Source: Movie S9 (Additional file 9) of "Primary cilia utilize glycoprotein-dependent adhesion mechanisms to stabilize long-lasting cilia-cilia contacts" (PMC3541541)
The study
The authors look at primary cilia of neighbouring cells in mouse tissues and in cultured MDCK (dog kidney epithelial) cells, and ask whether cilia that touch one another form real adhesions and how these behave.

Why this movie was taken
To follow cilia that are touching in a layer of cells stimulated to divide. Polarized, filter-grown MDCK cells stably expressing SmoYFP, a fluorescent membrane protein that marks cilia, were treated with hepatic growth factor (10 ng/mL, basal side) to induce mitosis and cell movements. Live confocal z-stacks, shown in greyscale. Going by the legend of the matching figure, the left panel is a maximum projection of z slices 1-10 (the apical surface, where the cilia are) and the right panel is a single section through the nuclei of the same field, where cell division can be followed. The figure legend gives one stack every 9.3 min; the same interval is likely for the movie but is not stated. No clock or scale bar is visible in the supplied frames.

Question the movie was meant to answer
What happens to cilia, and to contacts between them, in cells stimulated to divide?

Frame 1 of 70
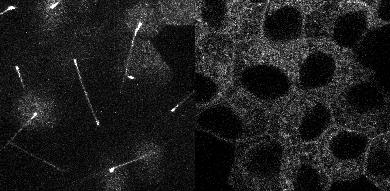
This is a kidney epithelial sheet in which each polarized MDCK cell normally raises one primary cilium from its apical surface. The cilium is a microtubule axoneme sheathed in membrane and rooted on the mother centriole as its basal body. SmoYFP concentrates in that membrane, so the cilia stand out as thin lines, while weaker signal in the cell body leaves the nuclei as dark ovals. A few cells are almost entirely dark, probably because they express little SmoYFP, so their cilia could go unseen.

HGF reaches the Met receptor from the basal side and pushes cells to move and divide. In other work, ciliated cells lose the cilium before mitosis, freeing the centrioles for the spindle poles; some resorb it, but cultured mouse kidney duct cells mostly end by shedding it [PMC6699714]. The experiment therefore asks whether a cilium touching its neighbour holds on, is dragged, or lets go when its cell moves or divides.

At the start the layer looks to be in interphase: the nuclei in the section are smooth and intact, with no evident mitotic cell. Several cilia are long enough to span much of a cell. One line has a bright spot at each end, as if two cilia from neighbouring cells met tip to tip; to its right a long cilium runs past a neighbour's bright base; and two others converge in a V. These are candidate contacts only, since a projection can make cilia at different heights appear to touch.

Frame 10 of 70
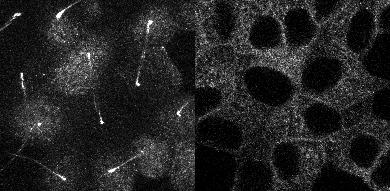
The sheet is still in interphase and its cells shift a little against one another, as HGF would be expected to make them do. Nuclei turn, change shape and change neighbours, yet all keep smooth outlines; sideways shifts shared by the whole field reverse from stack to stack and may be the stage. The two nuclei now side by side near the top are not daughters: one moved into the section beside an established neighbour.

The presumed tip-to-tip pair in the centre stays aligned, with the distance between its bright ends almost unchanged although one end has moved sideways. That fits two cilia joined while their bases move, but does not prove adhesion. In the second candidate contact, to its right, the long cilium first ran past its neighbour's bright base; from the next stack a nearly straight line joins the two bases and stays, which an overlap of two shafts lying side by side would explain. Its gaps along the way were transient, so they are not evidence of detachment. The V also persists, though its arms now look more like crossing shafts.

The haze around one end of the central pair is probably the apical surface bulging into the imaged slices. Similar haze over other cells makes a focus shift possible, and the nucleus beneath is intact.

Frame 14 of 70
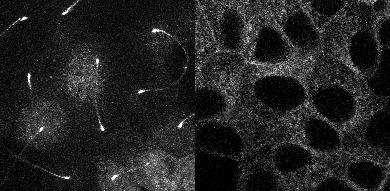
The sheet remains in interphase: nuclei slide, and the large central one turns, but their outlines stay smooth, and no cell rounds up. The clearest change is in the right-hand ciliary pair. Its nearly straight link bows slightly, then swings within a single interval into a wide arc that persists through the next frames. The presumed bases stay about as far apart as before, although the visible path between them is much longer.

Ciliary growth that fast is unlikely. The joined cilia probably formed an arch above the cells, seen edge-on before it tipped sideways like a bucket handle; sliding out of an overlap is another possibility. The segments near both bases turned with it, so the axonemes bend while the link appears to hold. A small bright spot partway round could be the tip contact, but could also be membrane or cargo on one shaft.

The central pair shifts with its bases without separating, and the V persists.

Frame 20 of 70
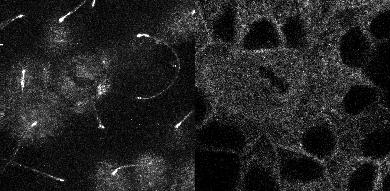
The large central cell has entered mitosis. Its nucleus loses its smooth outline within a single interval, and cytoplasmic SmoYFP signal floods around irregular dark chromatin. This fits envelope breakdown and prometaphase. The chromatin then gathers into a narrow bar, probably a metaphase plate seen edge-on. The cell rounds and widens as its cortex stiffens, flattening the side of the nucleus above it. The earlier haze here was therefore probably this cell bulging apically before division.

The upper cilium of the central pair merges with a brightening apical haze and can no longer be picked out in the last stack before envelope breakdown. The timing fits cilium loss that frees the centrioles. Resorption into the cell and sudden shedding are both possible, since shedding takes seconds in other kidney cells [PMC6699714], and the haze could hide a stub. The neighbour's cilium stays and still reaches a bright patch at the rounded cell's edge. The patch lies off one end of the plate, so it is unlikely to be a spindle pole; it could be ciliary remnant or folded membrane, leaving the contact unresolved.

The right-hand arch rounds out and moves with its bases. Its link drops from view once but returns, so no detachment is shown.

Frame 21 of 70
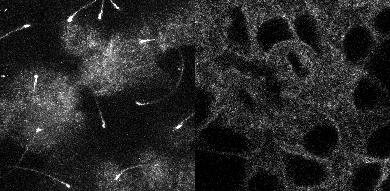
The central cell has passed through anaphase into cytokinesis within one interval. Its single metaphase plate has become two dark chromatin masses, separated roughly across the plate's long axis. Spindle forces and cell elongation probably drove them apart. The apical haze is now two bulges joined by a narrower waist, as expected if an actomyosin ring is pinching the equator. The upper daughter is already round around its chromatin.

Nearby nuclei and cilia shift together, more on the daughters' upper and left sides than at the right edge, so the layer is probably yielding to this shape change. The neighbour's cilium stays extended, its far end at the upper daughter's edge near the furrow. The bright patch there has faded to a faint rim, favouring folded membrane over a lasting ciliary remnant, and neither daughter shows a clear new cilium.

The right-hand arch keeps its curve and midway spot. Its upper stretch is lost against the haze, so detachment remains unproven. The V persists.

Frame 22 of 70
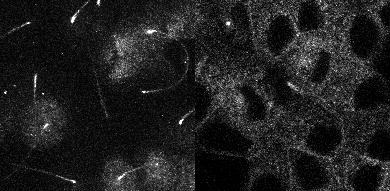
The dividing cell has moved into telophase and its daughters are almost separated. The two chromatin masses are farther apart and look broader and smoother, which fits decondensation and nuclear envelope re-forming. A short SmoYFP-bright streak now lies midway between them, across the division axis. It is probably membrane packed into the closing furrow or the midbody region, and supports reading the earlier patch beside the furrow as folded membrane.

The apical bulges have shrunk and parted, as expected if the daughters are relaxing. Part of this is probably a focus change, since several ciliary bases dim and one now appears in the nuclear section.

The neighbour's cilium runs faintly past the receding edge of the upper daughter, with no visible partner, and neither daughter shows a definite new cilium. The right-hand arch can be traced again almost continuously between its bases. They have moved together at nearly constant spacing, so that link outlasted the adjacent division so far. The V persists.

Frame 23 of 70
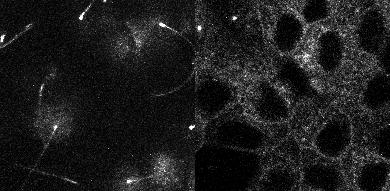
The daughters are moving into late telophase or early G1. Both nuclei, narrow a moment ago, have swollen into smoother, dark ovals, as expected when the nuclear envelope re-forms, nuclear import resumes and chromatin decondenses. The bright furrow streak has given way to a diffuse patch; the midbody may have shifted apically, as in other epithelia, or been cut. Beside it a dark gap, first seen in the previous two stacks as a branching band between the daughters, is now a short wedge. It is probably unlabelled medium in the valley between two bulging cells, cut here because the section has moved apically; a nucleus or a SmoYFP-poor neighbour squeezing in is less likely. The upper daughter's apical haze keeps shrinking, so its rounding is probably easing.

The whole field shifts in one direction, farther near the daughters than at the edges, so relaxation may add to stage movement. The right-hand arch moves too. Both arms remain visible, but its outer bend now reaches the image edge and its lower base has dimmed, so continuity there cannot be checked.

The neighbour's cilium from the former central pair is no longer visible. Having already been dim, it may have left the imaged slices, so resorption is not shown. The V's arms now clearly cross, so contact there remains unproven. Neither daughter shows a definite new cilium.

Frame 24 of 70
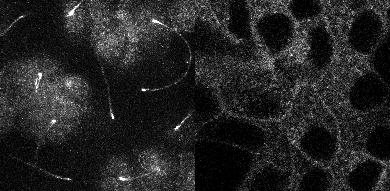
Most of the sudden change comes from the imaged slices now lying deeper relative to the cells, and the field has also jumped back by about as much as it moved in the last interval, more like the stage than the sheet. Apical haze spreads over several cells at once, the dark gap between the daughters is gone, and ciliary bases that had appeared in the nuclear section give way there to nuclei. This haze is therefore not evidence of new mitotic rounding, and the nuclei that blurred or left the section on the left, including the lower daughter's, need not have broken down.

The deeper view shows that the right-hand ciliary link has survived the neighbouring division. Both bases are bright again, and one continuous arc, with its midway spot, joins them even as they move together with their cells. This fits a flexible contact that tolerates cell movement.

The neighbour's cilium from the former central pair is probably the long one now visible again, reaching toward the upper daughter's haze, so its earlier loss was not resorption. It has no visible partner, and neither daughter shows a definite new cilium. One V arm is too faint to trace to the crossing.

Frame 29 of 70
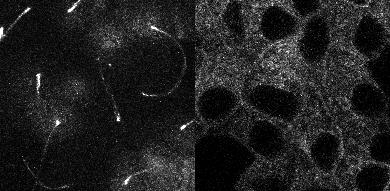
The layer is still in interphase apart from the recent division, and its ciliary links bend rather than break. The right-hand arch still curves between its two bases while they shift with their cells. Its lower base dims and brightens, probably as it moves through the edge of the imaged slices. The midway spot is no longer distinct, so it is a poor marker of a tip junction and may have been moving cargo.

In the V, the lower cilium goes from nearly straight to a deep U and holds that shape. The bend lies beside the other cilium's far end, so contact may be deflecting it, though base movement or flow could also bend a flexible axoneme.

The nuclei that blurred on the left are smooth ovals again. One is the lower daughter's, now the large central oval, its outline more than twice its telophase area; the upper daughter's is the upright oval above and to its right. Both look like expanded G1 nuclei. The former central pair's remaining cilium stays extended. A small SmoYFP spot beside its far end appears only now; it could be a nascent cilium or a vesicle, so reciliation is not shown.

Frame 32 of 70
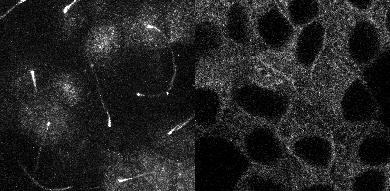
The sheet stays in interphase, and its ciliary contacts keep adjusting. The leftward shift here is shared almost equally by the whole field and follows a rightward one, so it may be the stage and is poor evidence for cell sliding. Both daughters' nuclei remain smooth ovals, and another nucleus below the centre turns from upright to sideways without losing its outline, so the brighter haze over several cells is apical surface or focus, not mitosis.

The right-hand arch narrows as it travels with its cells, again a bend without visible rupture. Its upper stretch now fades into haze near the base, so continuity cannot be checked there. The bright spot now on the shaft lies near the lower base, not midway, favouring moving cargo over a fixed tip junction if it is the same spot.

The small spot beside the former central pair's remaining cilium persists, and a spot now lies at that cilium's far tip. This could be a nascent daughter cilium meeting it again, but a vesicle or the tip itself would look alike.

The V's lower cilium opens from its U into a shallower curve, with the other's end still nearby. The shaft is flexible, but adhesion remains unproven.

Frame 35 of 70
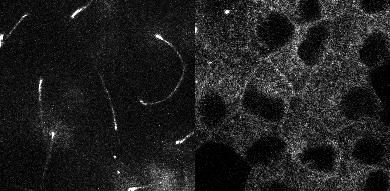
The right-hand ciliary link still spans its two cells, and the gap beside its upper base was only masked by apical haze. Once the haze thins, an unbroken curved shaft joins the bases, which stay about equally far apart as they move. The bright spot on the shaft vanishes within one interval, so it was probably passing cargo or a chance vesicle, not a stable junction.

On the left, a cilium that looked short now appears long, reaching beside its neighbour's base. Growth that fast is unlikely; the clearing haze probably exposed its dim distal shaft, making this a new candidate contact.

The spot at the remaining central cilium's tip fades, and a short streak near the upper daughter lasts only one frame, which weakens the case for a nascent daughter cilium. The V's lower cilium drifts out of view, so that contact cannot be followed. Nuclei shrink or blur as the imaged slices apparently move apically, with a probable ciliary base entering the nuclear section; no new mitosis is evident.

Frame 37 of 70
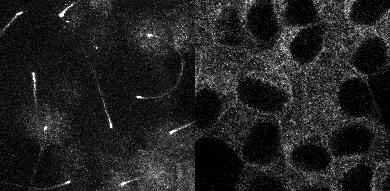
The layer stays in interphase and its ciliary contacts look unchanged in kind; the left and upward shift is common to the whole field and may be the stage. Nuclei that had looked small or blurred, the lower daughter's among them, are broad, smooth ovals again, and a nucleus replaces the probable ciliary base in the nuclear section. The imaged slices have therefore probably moved deeper, and the apical haze over several cells is not new mitotic rounding.

The right-hand arch keeps its bend from the lower base, but haze hides its upper stretch over this interval. Its bases remain about as far apart and the visible arc has not sprung straight, so masking is likelier than detachment. Haze also hides the distal shaft of the left cilium beside its neighbour's base.

A curved cilium, probably the V's lower member, has come back into view, and the other's faint distal shaft still reaches it. Their closeness has apparently lasted, but adhesion remains unproven. The central cilium persists; a new spot beyond its tip, at the edge of the upper daughter's nucleus, could be a nascent cilium or a vesicle.

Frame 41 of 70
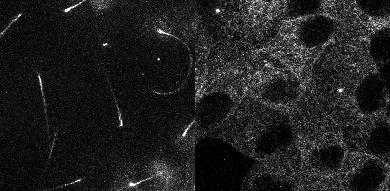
The right-hand ciliary link outlasts the haze that hid it. Its upper shaft reappears, and the full arc leads from the upper base toward the lower one. The lower base has not been lost: it fades from the apical view as a bright spot appears near the matching place in the nuclear section. The bases remained about equally far apart while both could be seen, so this supports masking, not detachment and rejoining.

The other spot now in the nuclear section is probably another ciliary base, and several nuclei fade together. The imaged slices have therefore moved apically, and the dim central nucleus, which is the lower daughter's, is not a new mitosis.

The left cilium's long distal shaft is uncovered again, running to its neighbour's proximal shaft. They converge in each clear view, so the candidate contact lasts, but adhesion is unproven. That neighbour's distal shaft can no longer be traced to the V's lower cilium.

The spot beyond the central cilium's tip persists as a short dash beside the upper daughter's nucleus. A nascent daughter cilium is now likelier than a passing vesicle, but it does not clearly lengthen or join that tip.

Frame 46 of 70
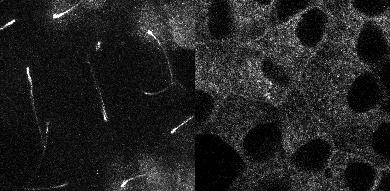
The right-hand ciliary link has changed shape, and its two members can now be told apart. After once swinging partly beyond the image edge, it returns as a smooth arc. Then, within one interval, the arch collapses: the visible path between the bases falls from about 1.7 to about 1.25 times their spacing, which itself hardly changes. The upper cilium straightens and runs past the lower one's end with a gap between them; one interval later they meet at a sharp corner, with a faint stub beyond. Stretching by the cells does not explain this. The cilia may be sliding into greater overlap or briefly parting and touching again, though part of a shaft leaving the imaged slices could mimic a gap. The contact now lies nearer the lower base than a midway tip junction would.

The left cilium's distal shaft lies along its neighbour's shaft throughout, favouring a lasting side-by-side contact.

The dash beyond the central cilium's tip, beside the upper daughter's nucleus, changes orientation, as a short pivoting cilium might, but does not join it. The lower daughter's nucleus narrows while others sharpen, probably tilting or leaving the section; no mitosis is evident.

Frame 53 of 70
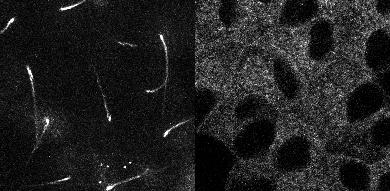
The small structure beyond the central cilium's tip now behaves like a young primary cilium. It pivots about one bright end, probably its base, while its fainter free end extends to about twice its former visible length. Tilting from upright to flat could add to that. Its bright end has stayed at the edge of, or over, the upper daughter's nucleus, which can be followed back to the division, so it is probably that daughter's new cilium in G1, plain about five hours after division if stacks are 9.3 min apart. The cell border around its base is not resolved, so a close neighbour is not excluded. It swings away from the older cilium's tip without rejoining it.

In the right-hand pair, the upper cilium's faint distal shaft runs well beyond where the lower one curves into it. Contact is therefore tip-to-side or side-by-side, as it looked at the very start when the upper cilium ran past the lower one's base; the wide arch between may have been a stretch of lesser overlap. The bases stay about equally far apart as the upper one shifts. The left pair also still converges into a shared distal line.

Nuclei come and go with smooth outlines; no new mitosis is evident.

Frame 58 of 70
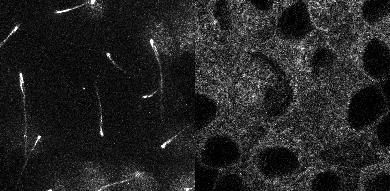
The layer stays in interphase, and its ciliary contacts adjust as their bases move relative to one another. In the left pair the bases move about 15% farther apart, yet the shafts still converge on a shared distal line. Apical haze hides this line at times, but it returns. Side-by-side shafts could slide along one another to take up such movement. In the right-hand pair the base spacing barely changes. The lower cilium still curves into the upper one's shaft, whose faint distal part runs on beyond. The downward and leftward shift is shared by the whole field and may be the stage.

The young cilium beside the upper daughter's nucleus swings around its bright basal end, lying flat, then steep, then flat again between successive stacks. Its apparent length changes with these swings, so tilt probably explains part of the lengthening described earlier. It remains unattached.

The two nuclei that fade are the daughters': the lower one becomes a dark crescent around brighter cytoplasm, and the upper one shrinks. With no apical rounding or condensed plate, they are probably leaving the section or indented rather than entering a second mitosis.

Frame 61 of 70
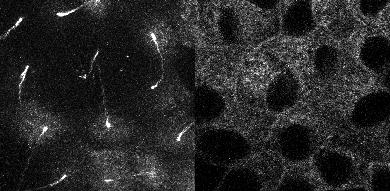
A young cilium now lies close to the older central one, but whether it is the one followed so far is uncertain. The first young cilium fades to faint dashes for two intervals, then a slender shaft appears with its free end pointing the other way and its bright end nearly twice as far from the upper daughter's nucleus as before. It may have flipped over on a base that moved, or this may be another cell's cilium. The shaft lies beside the older cilium's distal part, a possible renewed contact that one frame cannot show to be adhesion. A separate spot near its free end, above the lower daughter's nucleus, persists and becomes irregular; it could be that daughter's nascent cilium or vesicles.

The field shifts up and rightward as a whole. The left pair still converges until apical haze covers the junction, while its upper shaft bends. The right pair forms a smooth arc, but its upper member's distal extension is no longer visible, so sliding or tilting is possible.

The lower daughter's nucleus returns as a compact, smooth oval, confirming interphase. Widespread haze suggests the imaged slices moved deeper again.

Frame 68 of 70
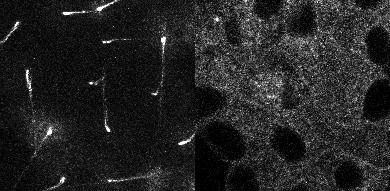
A second short cilium has probably formed near the older central one and reached it. The irregular spot left of the older cilium becomes a short dash, then a slender shaft from a bright base. Over the last two stacks its free end meets the older cilium's distal shaft, so nascent cilium is now likelier than vesicles. It has stayed above the lower daughter's nucleus, which can be followed back to the division, so it is probably that daughter's, appearing hours after the one beside her sister. Sister cells in mouse neuroepithelium also usually reciliate at different times [PMC3491994]. Adhesion to the older cilium is unproven.

The other young cilium swings away from the older one at once, so their closeness at frame 61 was no stable contact. It pivots through roughly half a turn about a nearly fixed base, and now points toward the right-hand pair.

In that pair the upper cilium's distal extension returns, with the lower one meeting its side again; base spacing barely changes. The left pair's shafts visibly converge before haze obscures their junction.

Both daughters' nuclei fade as a ciliary base enters the nuclear section, indicating an apical focus shift, not mitosis.

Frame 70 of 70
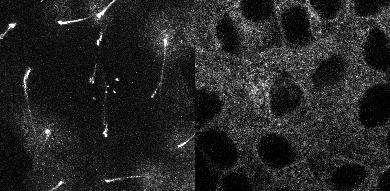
The second young cilium has let go of the older central one, so their meeting at frame 68 was brief rather than a lasting adhesion. Within one interval its shaft swings upright, its free end leaving the older cilium's side while its base moves little. The first young cilium swings next, from pointing toward the right-hand pair to pointing up toward a neighbour's base at the top. The second now points toward the first one's base, but a gap remains. Both young cilia are probably flexible and free to pivot, perhaps until they make a firmer contact.

Several small SmoYFP spots appear around the older cilium's distal end only in the last stack. They could be vesicles or shed ciliary membrane, but one frame cannot decide, and its shaft persists.

The right-hand pair is now a gentle curve little longer than the distance between its bases, and the left pair's shafts still converge, the upper one bowing. These links outlast the division and hours of bending, consistent with adhesion without proving it. Both daughters' nuclei return with smooth outlines, confirming refocusing, not mitosis.

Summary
Polarized MDCK cells each normally raise one flexible primary cilium, rooted by its basal body and marked here by SmoYFP. Times assume 9.3 min per stack. Over about 10.7 h the layer stayed mostly in interphase. Cells shifted modestly against one another; the larger shifts were mostly shared by the whole field and kept reversing, so the stage may explain them.

At first a central pair of cilia appeared joined tip to tip. By about 2.6 h (frame 18) the cell under one of them had lost its nuclear envelope, its cilium fading from view just before; a metaphase plate was seen at 2.9 h. Chromatin separated by 3.1 h and nuclei re-formed by 3.4 h, while the partner cilium remained without an evident partner.

A right-hand pair, overlapping from the first stacks, became a wide arch at about 1.7 h (frame 12), kept it through the neighbouring division, then drew into a shorter path from about 6.8 h (frame 45). A left pair converged side by side from about 5.3 h.

Both daughter nuclei can be followed after the division. A probable new cilium persisted beside the upper daughter's nucleus from about 5.6 h, 2.5 h after chromatin separation, and was plain by 8.1 h. A second formed above the lower daughter's nucleus, convincing by 10.4 h. Young cilia pivoted, approached the older cilium and moved away.

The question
Partly answered. Only one followed cell divided. Its presumed cilium was lost around mitotic entry and the central contact ended, while the neighbour's cilium persisted (frames 14–24). Resorption and shedding, the usual final step in another kidney line [PMC6699714], both fit. Apical haze hid the last step, so whether the contact broke before, during or because of that loss is unknown. Reciliation of both daughters, hours apart, is likely (frames 37–70), though cell borders around the new bases are not resolved and one young cilium's identity is uncertain at frame 61.

Contacts between non-dividing cells appear long-lived: the right-hand pair (frames 2–70) and left pair (frames 35–70) bent and shifted with their cells. The young cilia made only brief approaches (frames 61, 67–68). In the study's 65-h recording of SmoYFP cells, whose legend mentions no HGF, a three-cilium junction lasted at least 14 h, so long-lived contact does not seem to depend on HGF. Persistence fits adhesion, but projections, haze and a possible gap at frame 45 prevent proof, and an HGF effect cannot be judged without matched untreated cells.

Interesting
1. The right-hand contact changed its apparent overlap while its bases stayed roughly the same distance apart. The visible path was about equal to base spacing at first, about 1.7 times it as an arch (frames 12–44), 1.25 times after frame 45 and equal again by frame 61. Adhesions might slide along the membrane or release and re-form; an arch tilting upright would also shorten in projection. Confidence is moderate for the geometry, low for the mechanism. Faster 3D imaging with differently coloured neighbours, plus laser displacement of one cilium, would test this.

2. Young cilia swung about nearly fixed bases for most of the time and left the older cilium quickly (frames 53–70). New cilia may search for partners before acquiring adhesion molecules, or simply move with fluid. Confidence is moderate for pivoting, low for searching. Centriole, cell-border and adhesion-protein reporters, with flow controlled, would help.

3. SmoYFP spots clustered near a lower cilium at frame 53 and around the older central cilium's distal end at frame 70. They could be shed ciliary vesicles, perhaps from broken contacts, or intracellular vesicles. Confidence is low. Faster imaging with ciliary-membrane and axoneme markers, followed by electron microscopy, could distinguish these.

